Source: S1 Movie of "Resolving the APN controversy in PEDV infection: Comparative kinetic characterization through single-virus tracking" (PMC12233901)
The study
The authors follow single particles of porcine coronaviruses, including porcine epidemic diarrhea virus (PEDV), in live cells to examine what porcine aminopeptidase N (pAPN), a cell-surface protein, does in virus entry.

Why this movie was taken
It looks at PEDV together with pAPN and one endocytic marker in live intestinal porcine epithelial cells (IPECs) expressing fluorescently tagged proteins. Virus was adsorbed at 4 °C for 30 min, unbound virus was washed off, and cells were imaged at 37 °C by confocal microscopy. Two separate recordings are side by side. Red: PEDV with its envelope labelled by the lipophilic dye DiD. Green: pAPN. White: clathrin (Cla) in A, caveolin-1 (Cav1) in B. White arrows mark a particle in each panel in the first frame. Images are closely cropped and filtered. Each panel has its own clock in seconds; the last frame reads 189.0 s in A and 162.0 s in B. No scale bar is visible in the supplied frames.

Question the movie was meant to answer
How does the marked virus particle move over time, and how does its position relate to the pAPN and clathrin or caveolin-1 signals?

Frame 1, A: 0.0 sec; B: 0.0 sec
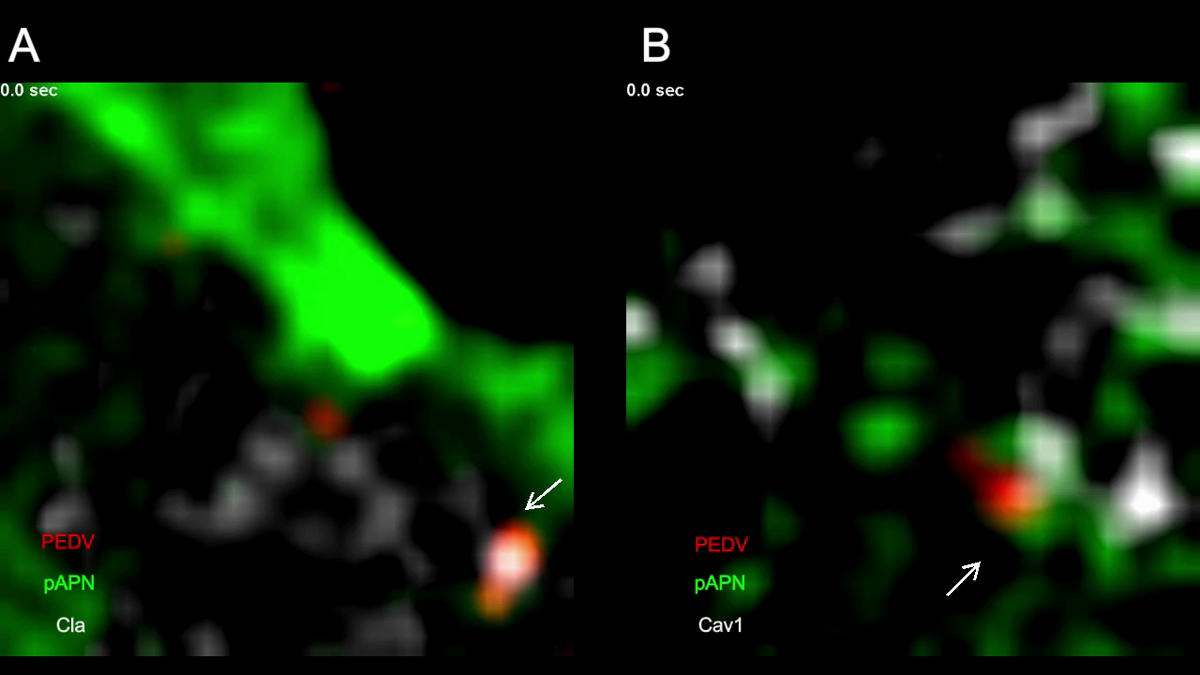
PEDV is an enveloped coronavirus that infects the pig's intestinal epithelium, and here it meets IPECs carrying tagged pAPN, a membrane peptidase whose role as a PEDV receptor is disputed. Binding at 4 °C lets virions attach while endocytosis is largely blocked; warming to 37 °C lets the membrane bud inward again. In other work, clathrin coats assemble into pits and are shed within seconds of scission, whereas caveolin-1 stays with its more stable membrane domains and carriers. The experiment asks whether pAPN travels with a virion into either route, with DiD reporting the viral envelope.

In the clathrin cell, pAPN is concentrated in a broad band, probably the cell margin, and the marked virion already coincides with a strong clathrin signal, with pAPN apparently mixed in. That fits a virion in a coated pit or a newly formed vesicle. A fainter virion lies between the pAPN band and a cluster of clathrin structures. In the other cell, the marked virion abuts a spot carrying both pAPN and Cav1 and overlaps only its edge, so association is less certain. Overlap at confocal resolution shows proximity, not binding, and one frame cannot tell surface from internalised virus.

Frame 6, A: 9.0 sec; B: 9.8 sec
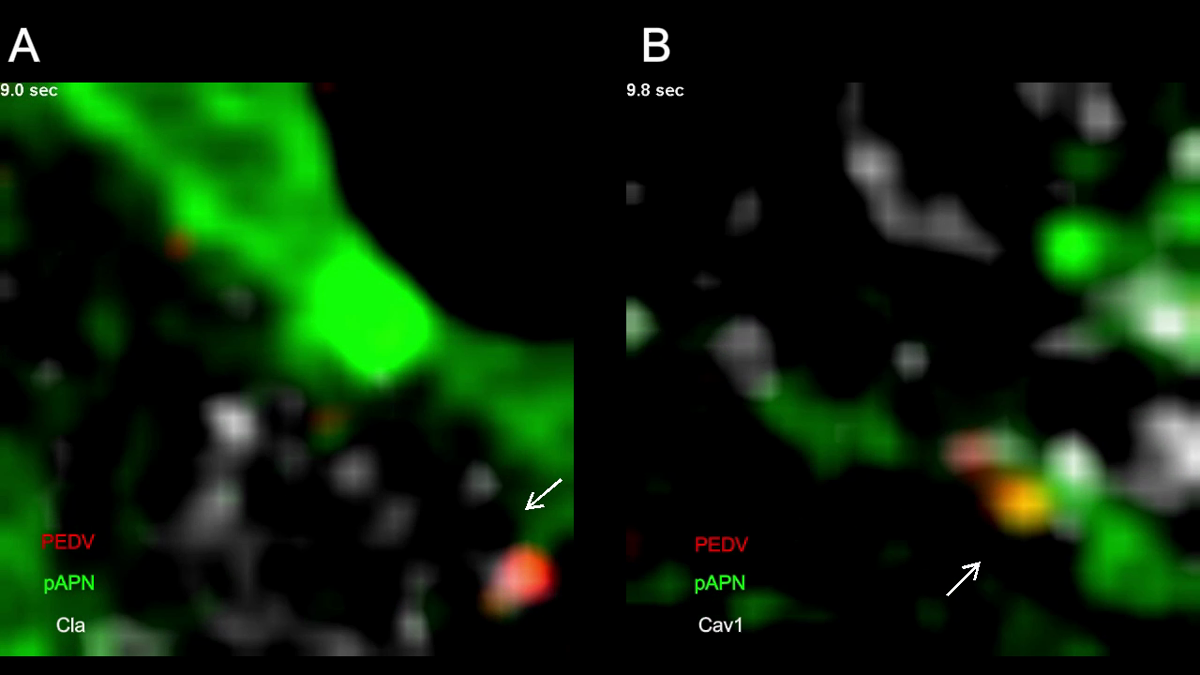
In the caveolin-1 cell, pAPN now coincides with the marked virion: it overlapped only the edge at the start, but fills the particle by 4.9 s and still does at 9.8 s, while the virion hardly moves. pAPN may be gathering under a tethered virus, or a pAPN-bearing membrane may have slid into register with it. Cav1 stays mostly beside this virion, though a smaller DiD spot next to it gains some Cav1 overlap. Neighbouring Cav1 structures rearrange too much between samples to follow individually, so brief contacts could be chance.

In the clathrin cell, the marked virion also stays nearly in place. Clathrin overlaps it strongly through 4.5 s, then by 9.0 s looks weaker and shifted to one side. This could be the start of uncoating, but a small focal shift or channel delay would look similar, so later frames must show whether the loss lasts. Neither virion has visibly travelled inward.

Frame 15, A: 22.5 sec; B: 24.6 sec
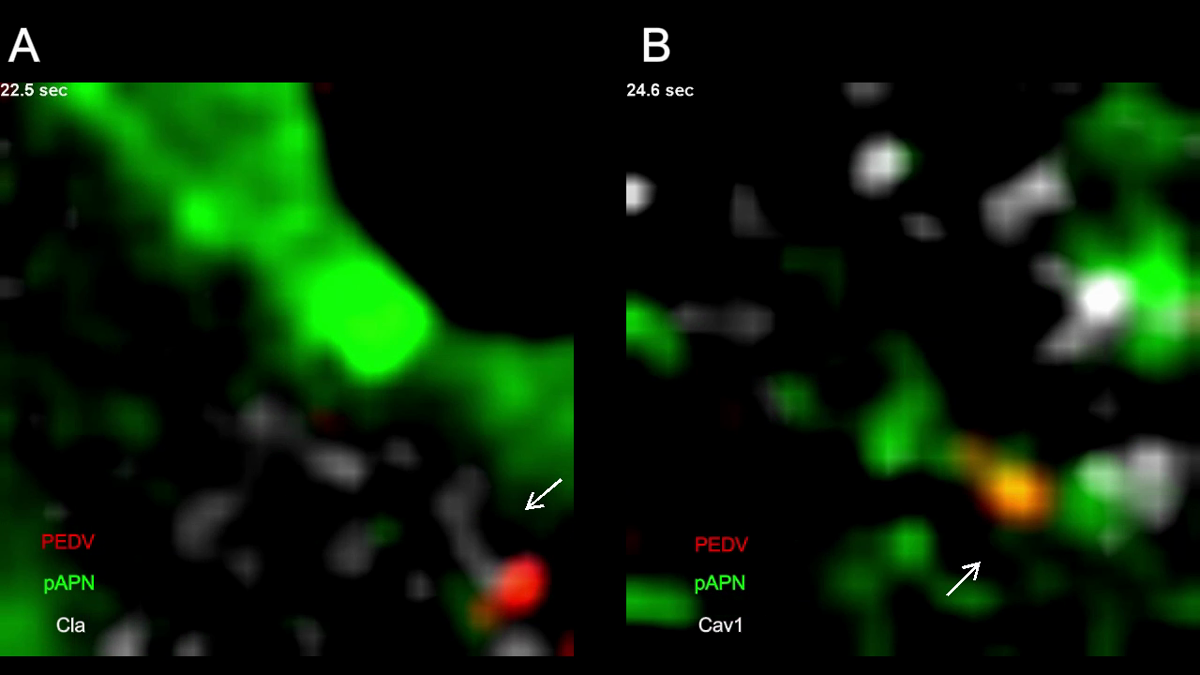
The clathrin-cell virion has lost most of its clathrin, and the loss largely holds. DiD dominates the particle at 13.5 s, clathrin returns to one edge at 18.0 s, and by 22.5 s an elongated clathrin structure only touches its side. Uncoating after scission would fit, but so would an abortive pit or a neighbouring coat drifting past. The partial return argues against reading this as one clean uncoating event. Little pAPN is now visible in the main particle; what remains is mostly at a smaller DiD spot attached to it. The virion stays near its starting place, so entry is not shown.

The caveolin-1 virion keeps its pAPN more steadily, though at 14.7 s pAPN covers only part of it. Cav1 overlaps briefly then, but lies beside it again by 19.6 s, favouring passing contact over stable capture in a caveolar carrier. The smaller adjoining DiD spot has lost its Cav1 overlap and gained some pAPN. Both virions are probably still tethered or confined.

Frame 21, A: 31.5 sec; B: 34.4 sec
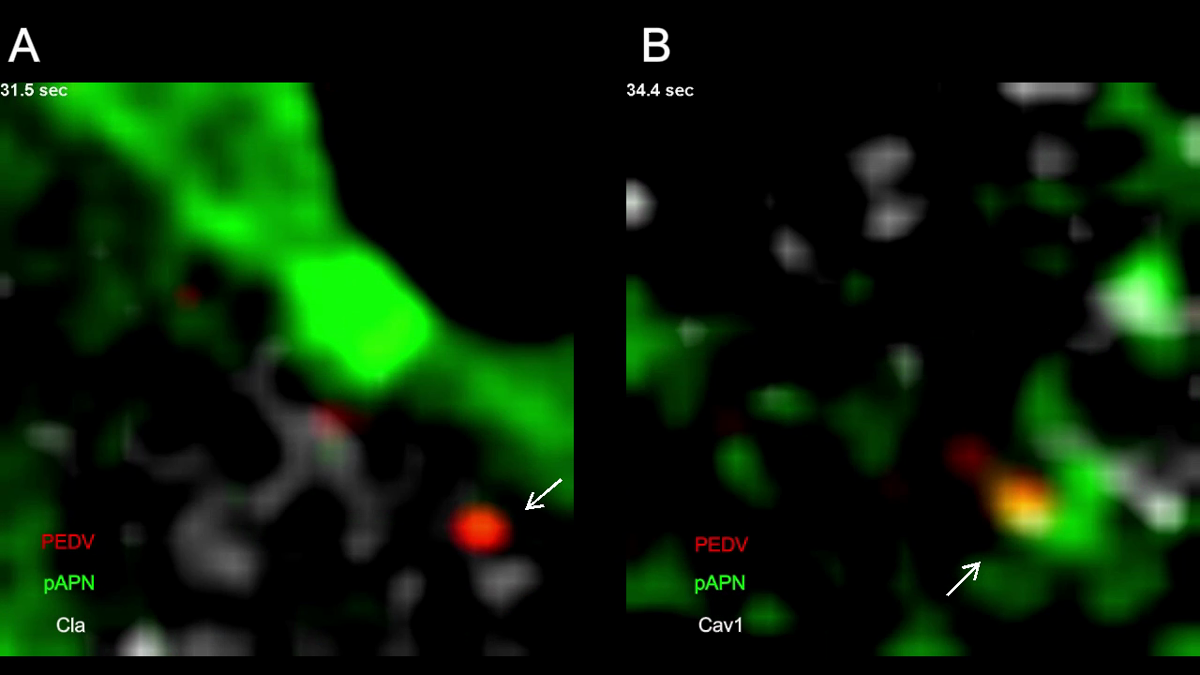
The clathrin-cell virion has now made a short, quick move instead of holding its place. Between 22.5 and 27.0 s it shifts by about one and a half particle diameters toward the pAPN-rich band, then nearly stops. It is round after the move, and the smaller DiD spot is no longer distinct; the two may have merged or aligned. Some pAPN reappears in the particle at 27.0 s and weakens by 31.5 s. Clathrin touches one side, then separates, so the step brings no lasting coat. Sliding along the membrane or a brief transport step in a vesicle would both fit, but moving toward the probable margin is not evidence of inward entry.

The caveolin-1 virion remains confined with some pAPN, while a larger pAPN structure now borders it. Cav1 covers the smaller DiD spot at 29.5 s and is gone from it by 34.4 s, when a pale overlap appears on the main virion's lower edge. Such alternation still favours intermittent contact over stable caveolar capture.

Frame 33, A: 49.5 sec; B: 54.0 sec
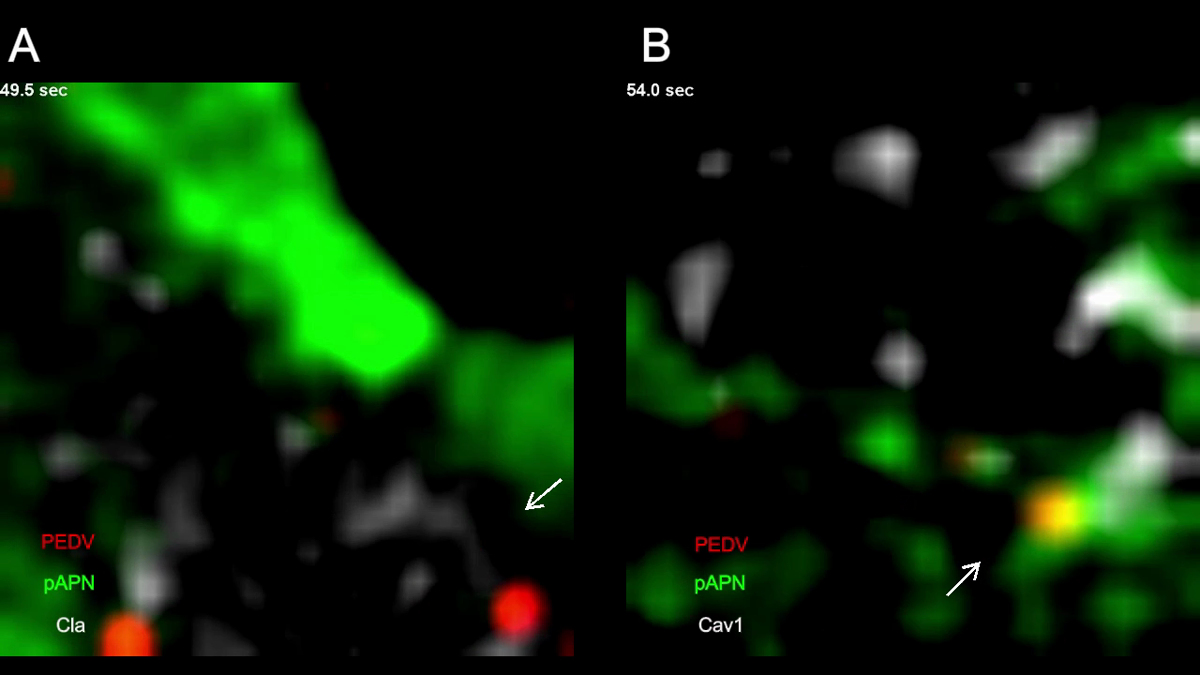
The clathrin-cell virion makes a second quick step, again without a clathrin coat around it. It jitters locally from 31.5 to 45.0 s, then by 49.5 s has jumped nearly two diameters, this time away from the pAPN band. Pause-and-jump motion could be vesicle transport or release from a surface tether; one step cannot separate them, though its direction fits inward movement better than the earlier one. Little pAPN is visible in the particle from 36.0 s, and clathrin only touches its sides in turn. A second bright DiD particle, with some pAPN and clathrin beside it, has entered the cropped area.

The caveolin-1 virion drifts slowly, about half a diameter, while its smaller neighbour stays put, so the two are probably separate. Its pAPN signal dips at 39.3 s, then recovers to strong overlap by 54.0 s. Cav1 remains mainly beside it, but marks the smaller spot repeatedly from 39.3 s, suggesting a longer association there than the brief contacts noted earlier.

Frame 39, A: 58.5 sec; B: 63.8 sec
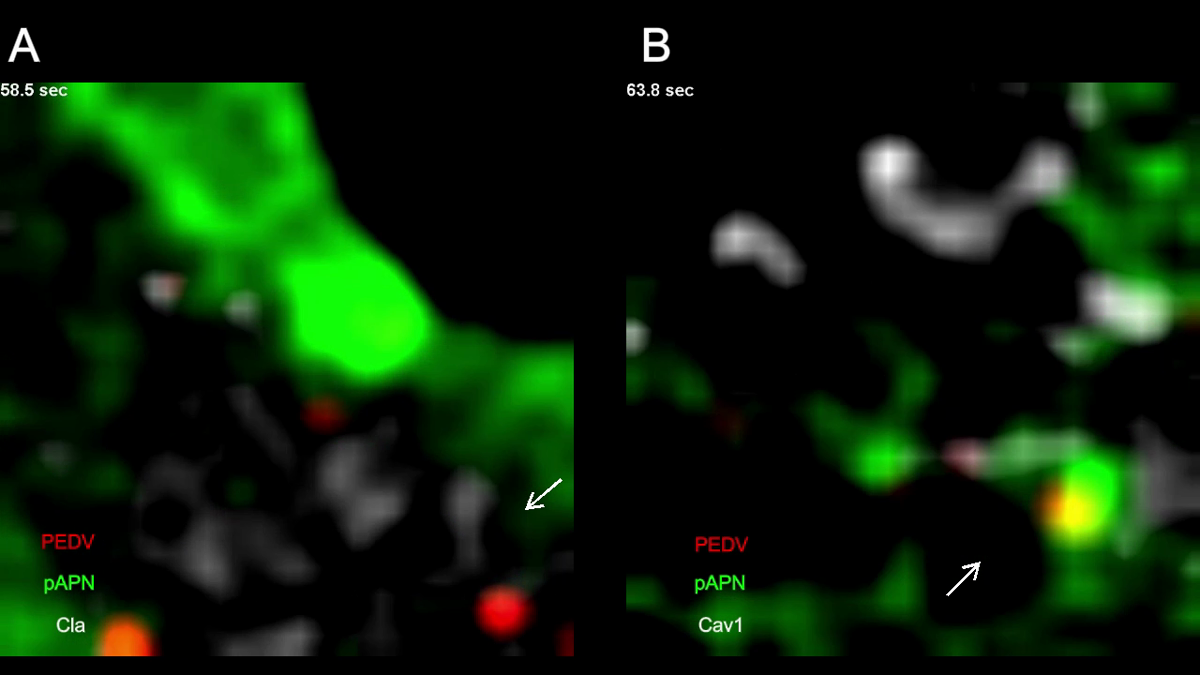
The clathrin-cell virion settles again after its jump, drifting only about a third of a diameter in 9 s. It still shows almost no pAPN, and clathrin only brushes one edge and then another, leaving the core clear at 54.0 s and a faint trace in it at 58.5 s. A particle nearly free of both markers could be in an uncoated vesicle that has lost or sorted away its pAPN, or be attached elsewhere on the surface. The second bright virion stays put and keeps some pAPN, so the loss is not shared by every particle.

In the caveolin-1 cell, pAPN condenses into a compact, bright spot over one side of the virion, leaving its opposite edge mostly DiD alone. Both move little, consistent with a virion held against a pAPN-rich membrane patch or vesicle. Cav1 touches the pAPN side at 58.9 s, then separates. The smaller DiD spot has pAPN without Cav1 at 58.9 s, then Cav1 with little pAPN at 63.8 s, which weakens my earlier suggestion of a longer Cav1 association there.

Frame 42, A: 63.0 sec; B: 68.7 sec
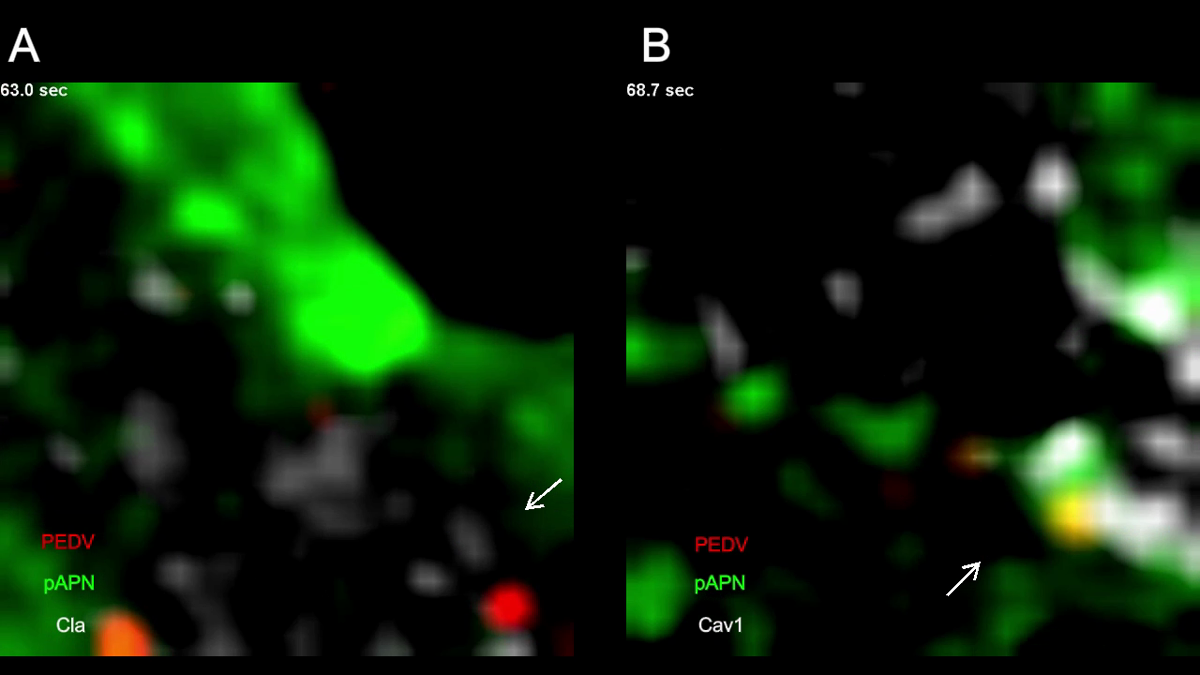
The caveolin-1 virion now sits against the strongest Cav1 signal it has met so far. One bright Cav1 structure covers the pAPN patch that had condensed beside the virion, and another reaches over its far side, covering a little under half of its core, while the virion keeps its pAPN and hardly moves. Cav1 and pAPN may be sharing a membrane domain that holds the virus at its edge, or Cav1 carriers may have docked next to it. Cav1 also brightens elsewhere on this side of the cropped area, away from the virus, so the virion need not have recruited it; a focal change could contribute. The overlap is one-sided and seen in a single sample, so it is close contact, not yet capture. The smaller DiD spot has swapped Cav1 for a little pAPN, continuing its alternation.

The clathrin-cell virion stays nearly in place without visible pAPN. Clathrin now touches its lower edge but does not cover it, giving no sign of a new coat.

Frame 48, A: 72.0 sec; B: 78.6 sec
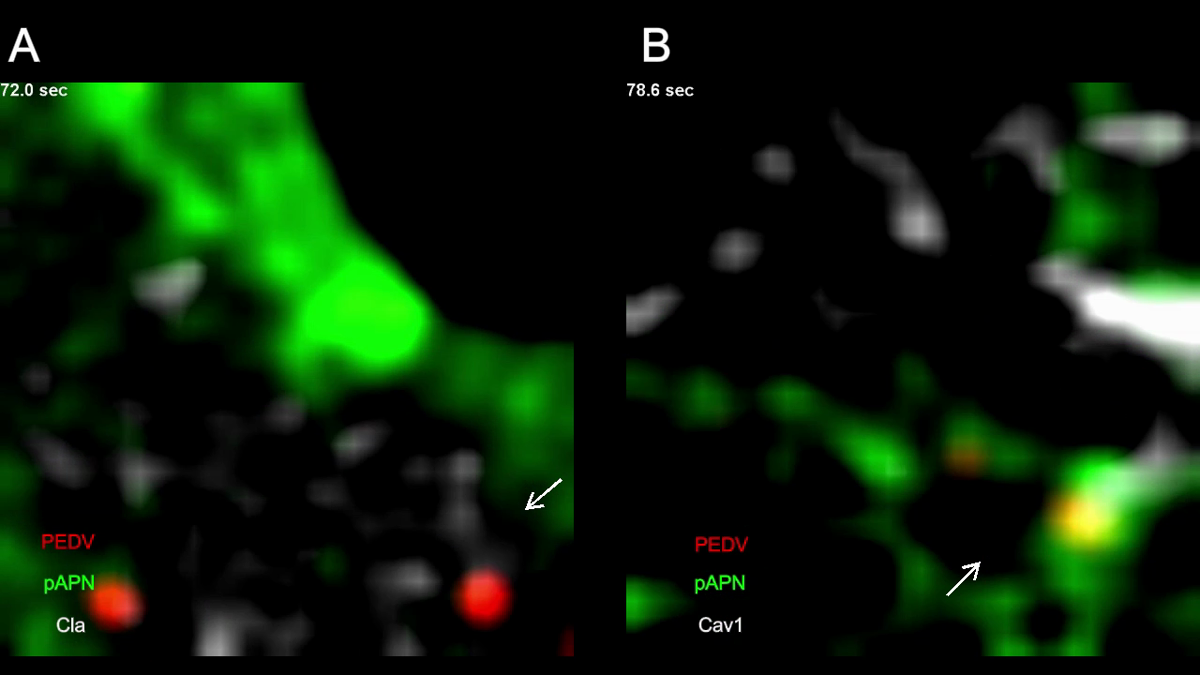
The caveolin-1-cell virion keeps its contact with Cav1 in weakened form, and keeps its pAPN. By 73.7 s most Cav1 has left the pAPN patch and the far-side structure is dimmer, yet it still overlaps about a quarter of the virion's core. By 78.6 s a tapering Cav1 extension crosses the patch and lies over nearly half of the core, while pAPN covers more of the virion, which shifts a little under a quarter of a diameter. Three successive samples with overlap make this longer than the earlier brief touches. Cav1 may be tethered to the pAPN-bearing membrane, or the virion may simply sit beside a Cav1-rich area. The smaller DiD spot only trades Cav1 for pAPN again, so lasting overlap is not shared by every DiD spot here.

In the clathrin cell, the marked virion pauses, then shifts about half a diameter between 67.5 and 72.0 s, still without visible pAPN. Clathrin touches its edges but does not enclose it. The second bright virion loses most of its pAPN overlap by 67.5 s, then shifts similarly, so my contrast between the two no longer holds. It may have shed pAPN or simply moved off a pAPN-rich area.

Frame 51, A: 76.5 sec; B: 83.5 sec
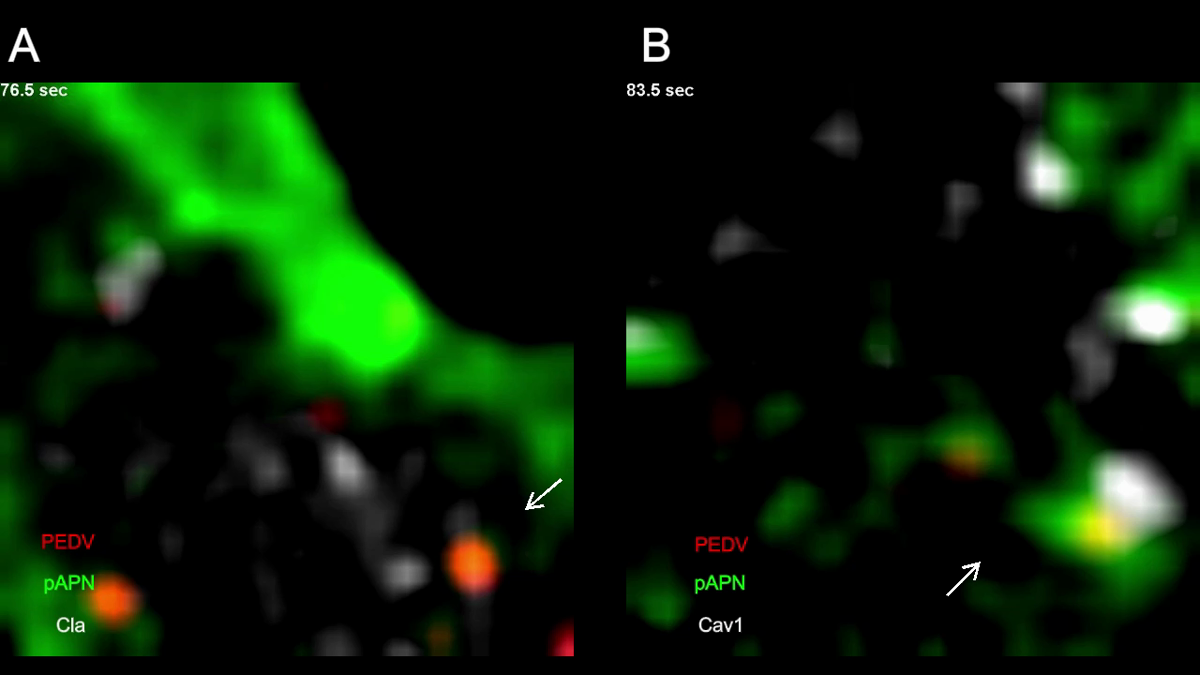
The clathrin-cell virions regain pAPN together, so its earlier disappearance was not a one-way loss. Between 72.0 and 76.5 s the marked virion moves about two-thirds of a diameter back toward the pAPN band and takes on overlap across most of its body, while the second virion gains it almost without moving. Because two distant particles change in the same step, and faint DiD spots also appear elsewhere, a small focal shift is at least as likely as receptor recruitment. This weakens my earlier suggestion that the marked virion had lost or sorted away its pAPN. Clathrin touches it only as thin extensions, so there is still no coat.

In the caveolin-1 cell, a compact, very bright Cav1 structure now abuts the virion and overlaps nearly half of its core, while the virion shifts about a third of a diameter and keeps its pAPN. This is the fourth sample in a row with Cav1 on part of the virion, so contact at this pAPN-rich site has now lasted about 15 s even though the Cav1 structures change shape. One persistent Cav1 domain or successive carriers could produce that. The smaller DiD spot keeps pAPN without Cav1.

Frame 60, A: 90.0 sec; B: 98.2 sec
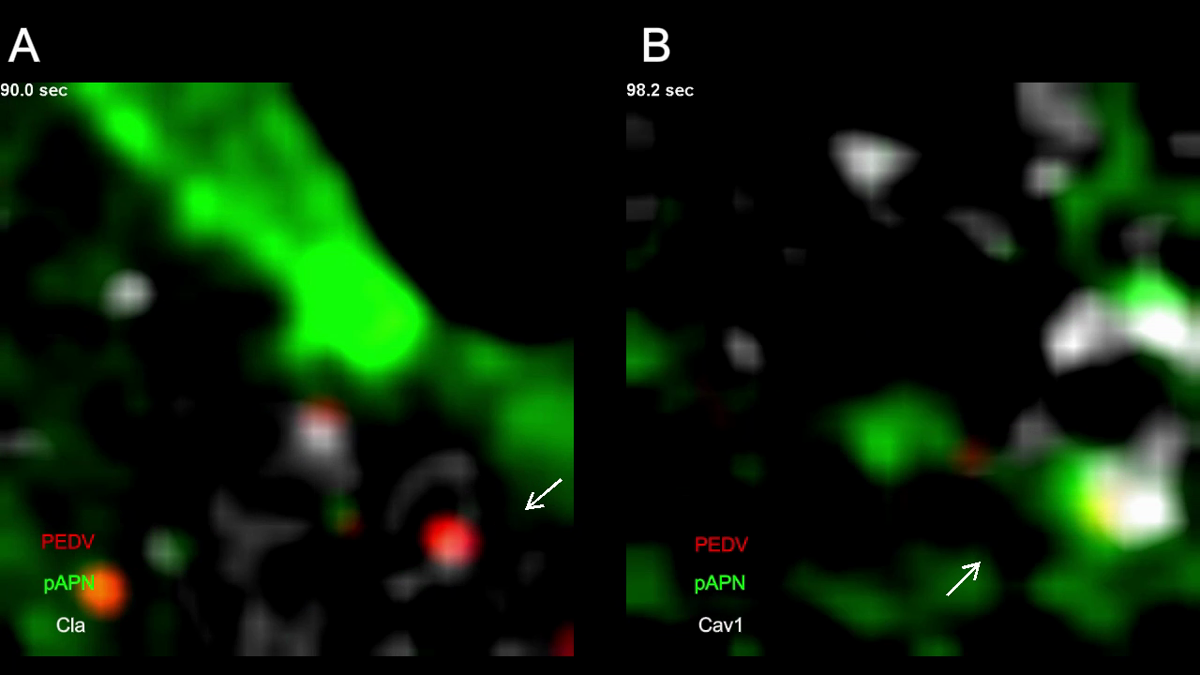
The caveolin-1 virion now makes its closest contact with Cav1 so far. At 88.4 s it sits within a pAPN patch with moderate Cav1 over more than half of its core, stronger there than around its rim. By 93.3 s Cav1 covers nearly the whole particle, and by 98.2 s it is brighter still, leaving the virion recognisable mainly along one edge. The virion moves only about a third of a diameter in all. Overlap has now built up across six samples since the virion and Cav1 came together, as gathering of Cav1 into the membrane beneath the virus would, although a dense Cav1 structure lying above or below would look alike and bright Cav1 can mask DiD. Only joint movement would separate these. The smaller DiD spot again gains Cav1 briefly, then loses it.

The clathrin-cell virion creeps about two-thirds of a diameter and loses most of its pAPN by 85.5 s. Clathrin overlaps part of its core throughout, about a third as bright as at the start, with a clathrin arc nearby at 90.0 s. This could be renewed coat contact or a passing structure. The second virion loses about half of its pAPN earlier and regains it by 90.0 s, so a shared focal shift no longer explains all the pAPN changes.

